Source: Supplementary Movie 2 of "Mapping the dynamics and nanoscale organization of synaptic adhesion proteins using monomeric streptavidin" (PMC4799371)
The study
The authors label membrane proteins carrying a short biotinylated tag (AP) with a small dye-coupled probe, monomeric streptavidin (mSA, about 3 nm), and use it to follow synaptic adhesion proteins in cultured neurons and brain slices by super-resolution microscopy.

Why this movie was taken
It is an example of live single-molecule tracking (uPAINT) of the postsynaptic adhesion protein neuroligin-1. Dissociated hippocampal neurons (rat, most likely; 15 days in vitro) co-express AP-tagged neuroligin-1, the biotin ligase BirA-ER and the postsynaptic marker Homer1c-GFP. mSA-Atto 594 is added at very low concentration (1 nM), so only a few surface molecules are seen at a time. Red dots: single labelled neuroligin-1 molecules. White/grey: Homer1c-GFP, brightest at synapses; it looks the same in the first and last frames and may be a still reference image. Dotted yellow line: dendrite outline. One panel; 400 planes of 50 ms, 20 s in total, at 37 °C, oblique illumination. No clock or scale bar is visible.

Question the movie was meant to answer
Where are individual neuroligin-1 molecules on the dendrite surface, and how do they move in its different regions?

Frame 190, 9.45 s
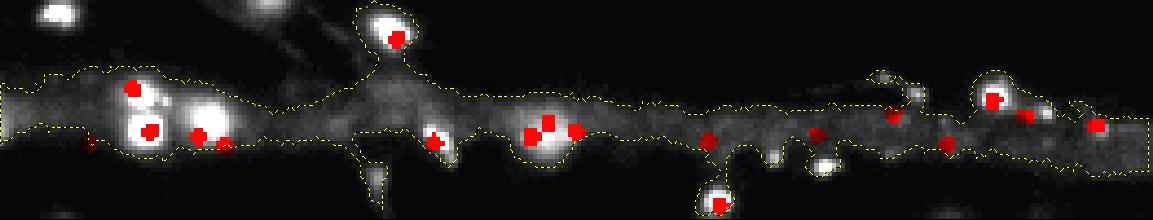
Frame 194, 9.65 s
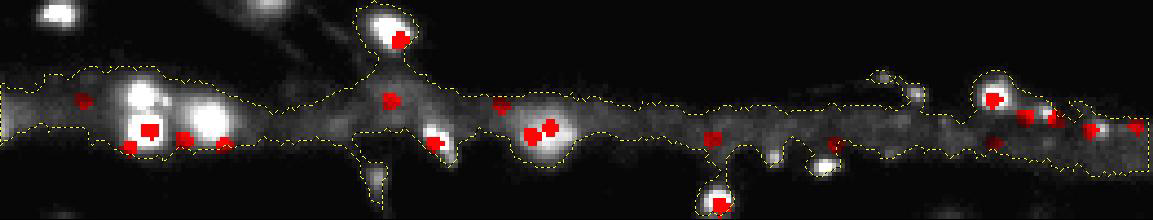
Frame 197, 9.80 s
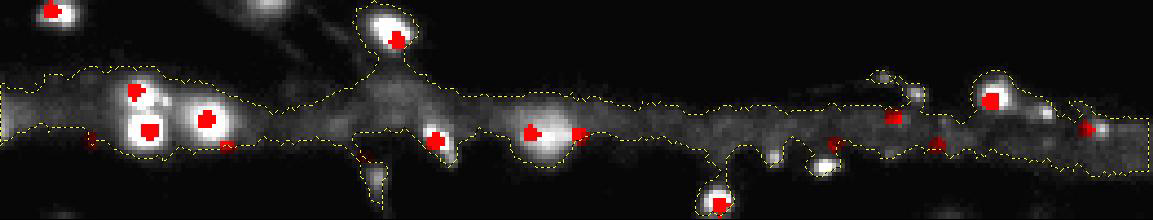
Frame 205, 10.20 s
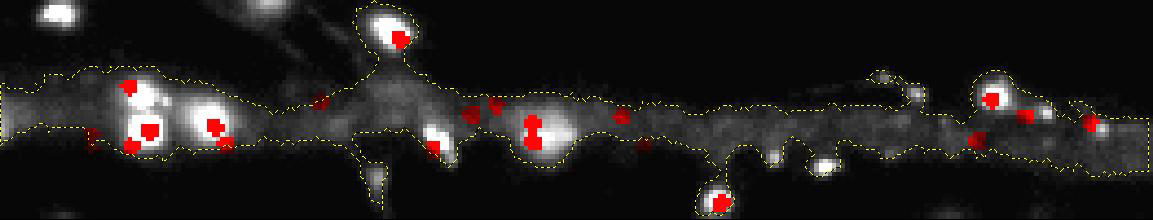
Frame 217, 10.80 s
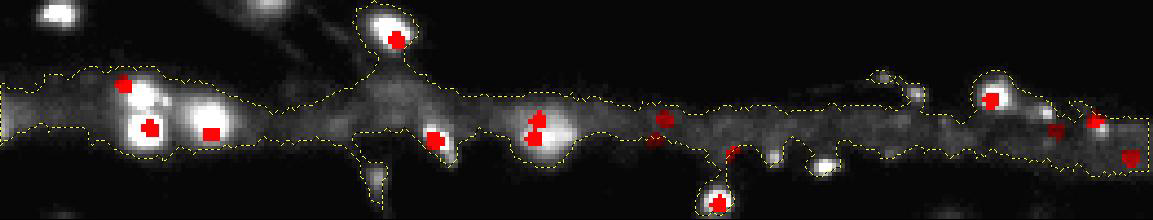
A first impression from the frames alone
A second neuroligin-1 position in one synapse turns from mobile to fixed and outlasts the first. Seen: in the first 9 s one inner position dominates, with changing visitors. A companion lies toward the upper part of the cluster at 9.45, 9.65, 10.20, 10.80, 11.65 and 12.00 s. From 12.55 s it lies beside the first molecule, and the pair keeps almost constant spacing in most sampled frames. At 18.25 and 20.00 s only the newer position is occupied. Inference: this could be a molecule wandering within a synapse and then immobilised, the late step of capture that the notes could not resolve at entry. The constant spacing may mean two discrete anchoring places. A new probe binding an already fixed molecule gives the same picture.

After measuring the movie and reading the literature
A second fixed neuroligin dot joins the first
In one large synaptic cluster a second fixed neuroligin-1 dot appears beside an older one two frames after a wandering dot was last seen nearby, which fits the synaptic trapping the authors describe but fits almost equally well a new label landing on a molecule that was already fixed.

What could not be tested, and what went against. The claim needs proof that the wandering dot and the later fixed dot are one molecule. Brightness would be the test, but the red dots are masks painted on a still grey image, so none is stored. The jump test went against: between frames 244 and 246 the dot would have crossed about 0.55 µm, expected for only 0.6-2.5% of freely moving neuroligin-1 and almost never at the slower speed modelled inside synapses.

What is seen. In one cluster, one position (A) is occupied from the start. Seventeen visitor bouts fill 47% of frames 1-245; the companions listed from 9.45 to 12.00 s belong to several of them. The last is unbroken from 237 to 244, merges with A at 245, and a dot stands at a new place B from 246. B had been hit in 3 of 245 frames before and is then present in at least 76% of frames per bin. The visitor's displacement grows with time; B's stays flat. A and B stay about 0.7 µm apart, widening slowly. A is still seen at frame 398, so 'outlasts' rests on the last three frames.

What it means. Timing favours capture: 8% of random earlier frames follow such a visit. Counts do not: of six late-starting fixed sites, only B had this lead-in, and two began with nothing within 10 pixels. Sixteen of 17 visits did not end in lasting fixation at B. I put capture at 45% and a new label on an already fixed molecule at 40%. Cause, including scaffold or neurexin binding, is untested. Two anchors in one synapse is not shown: immobile molecules keep constant spacing anyway, dots nearer than about 3.5 pixels merge, and the cluster may hold two synapses.

Repeat. Movie 6 is the same red data with Nrx1β added, so there is no independent test.

Known or not. The source paper says trapping events are visualised and that each synapse has one to two domains made by a few trapped molecules (Figs 2, 5, 7; Supplementary Fig. 5). The nearest paper I opened, PMC9083120, models this as diffusional trapping. Nothing is left as new beyond one ambiguous example. Raw intensities and many events, with and without the PDZ-binding motif, would settle it.

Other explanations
1. New probe on an already fixed molecule while the visitor bleaches or leaves: about 40%. For: the other 5 of 6 late-starting sites lack an unbroken lead-in; at native (213,27) frame 352 and (26,18) frame 337 nothing was within 10 px in the 10 frames before; a visitor lies within 5 px in the last two frames before 36% of random frames; the jump need not be explained. Against: needs departure and arrival to coincide within about two frames.

2. Identity exchange during the merge, or a different molecule arriving fast: about 10%. For: frame 245 is one merged dot, and 8 of 35 two-frame displacements were this large. Against exchange: A's mean x is 120.31 before and 120.33 after.

3. Segmentation or drift artefact: about 5%. For: merged single dots at 245, 247, 258. Against: B is seen alone in 24 frames; other fixed spots share no common x shift.

Separate from these: 'two anchors in one synapse' is untested. The 0.7 µm spacing exceeds the roughly 350 nm PSD quoted in PMC9083120, so two synapses under one blurred spot is a live alternative, and any two immobile molecules keep constant spacing.

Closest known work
Nearest: PMC9083120 (opened): uPAINT of AP-neuroligin-1 with mSA, diffusional trapping, transient confinement domains about 87 nm, D 0.15 outside, 0.06 inside, 0.006 trapped. Same process and similar numbers; population statistics and simulation, other dye and Homer1c-DsRed. What is left as new: only one unproven example.
PMC4799371 (source, opened): trapping and one to two domains per synapse, population level.
PMC9084894 (opened): MDGA2 knock-down increases neuroligin-1 confinement at DIV 14; same probe.
PMC6070337 (opened): several small neuroligin-1 clusters per synapse, static dSTORM.
PMC4956670 (opened): PSD-95-binding probe confined within PSD sub-regions; not neuroligin.
PMC5779237 (abstract only): AMPA receptors in stable confined domains; different protein.

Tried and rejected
Brightness identity test: impossible. Automatic linking swapped identities at merges, replaced by disc fitting of masks. Movie 6 as a repeat: same acquisition. Stage drift for B's 0.8 px shift: not shared. Late-onset search: 9 candidates; 3 were already occupied (native (33,31), (33,27), (248,27)), leaving 6 including B; 1 of 6 had a near-unbroken lead-in. My first draft put capture at 60%; the jump test and these counts lowered it.

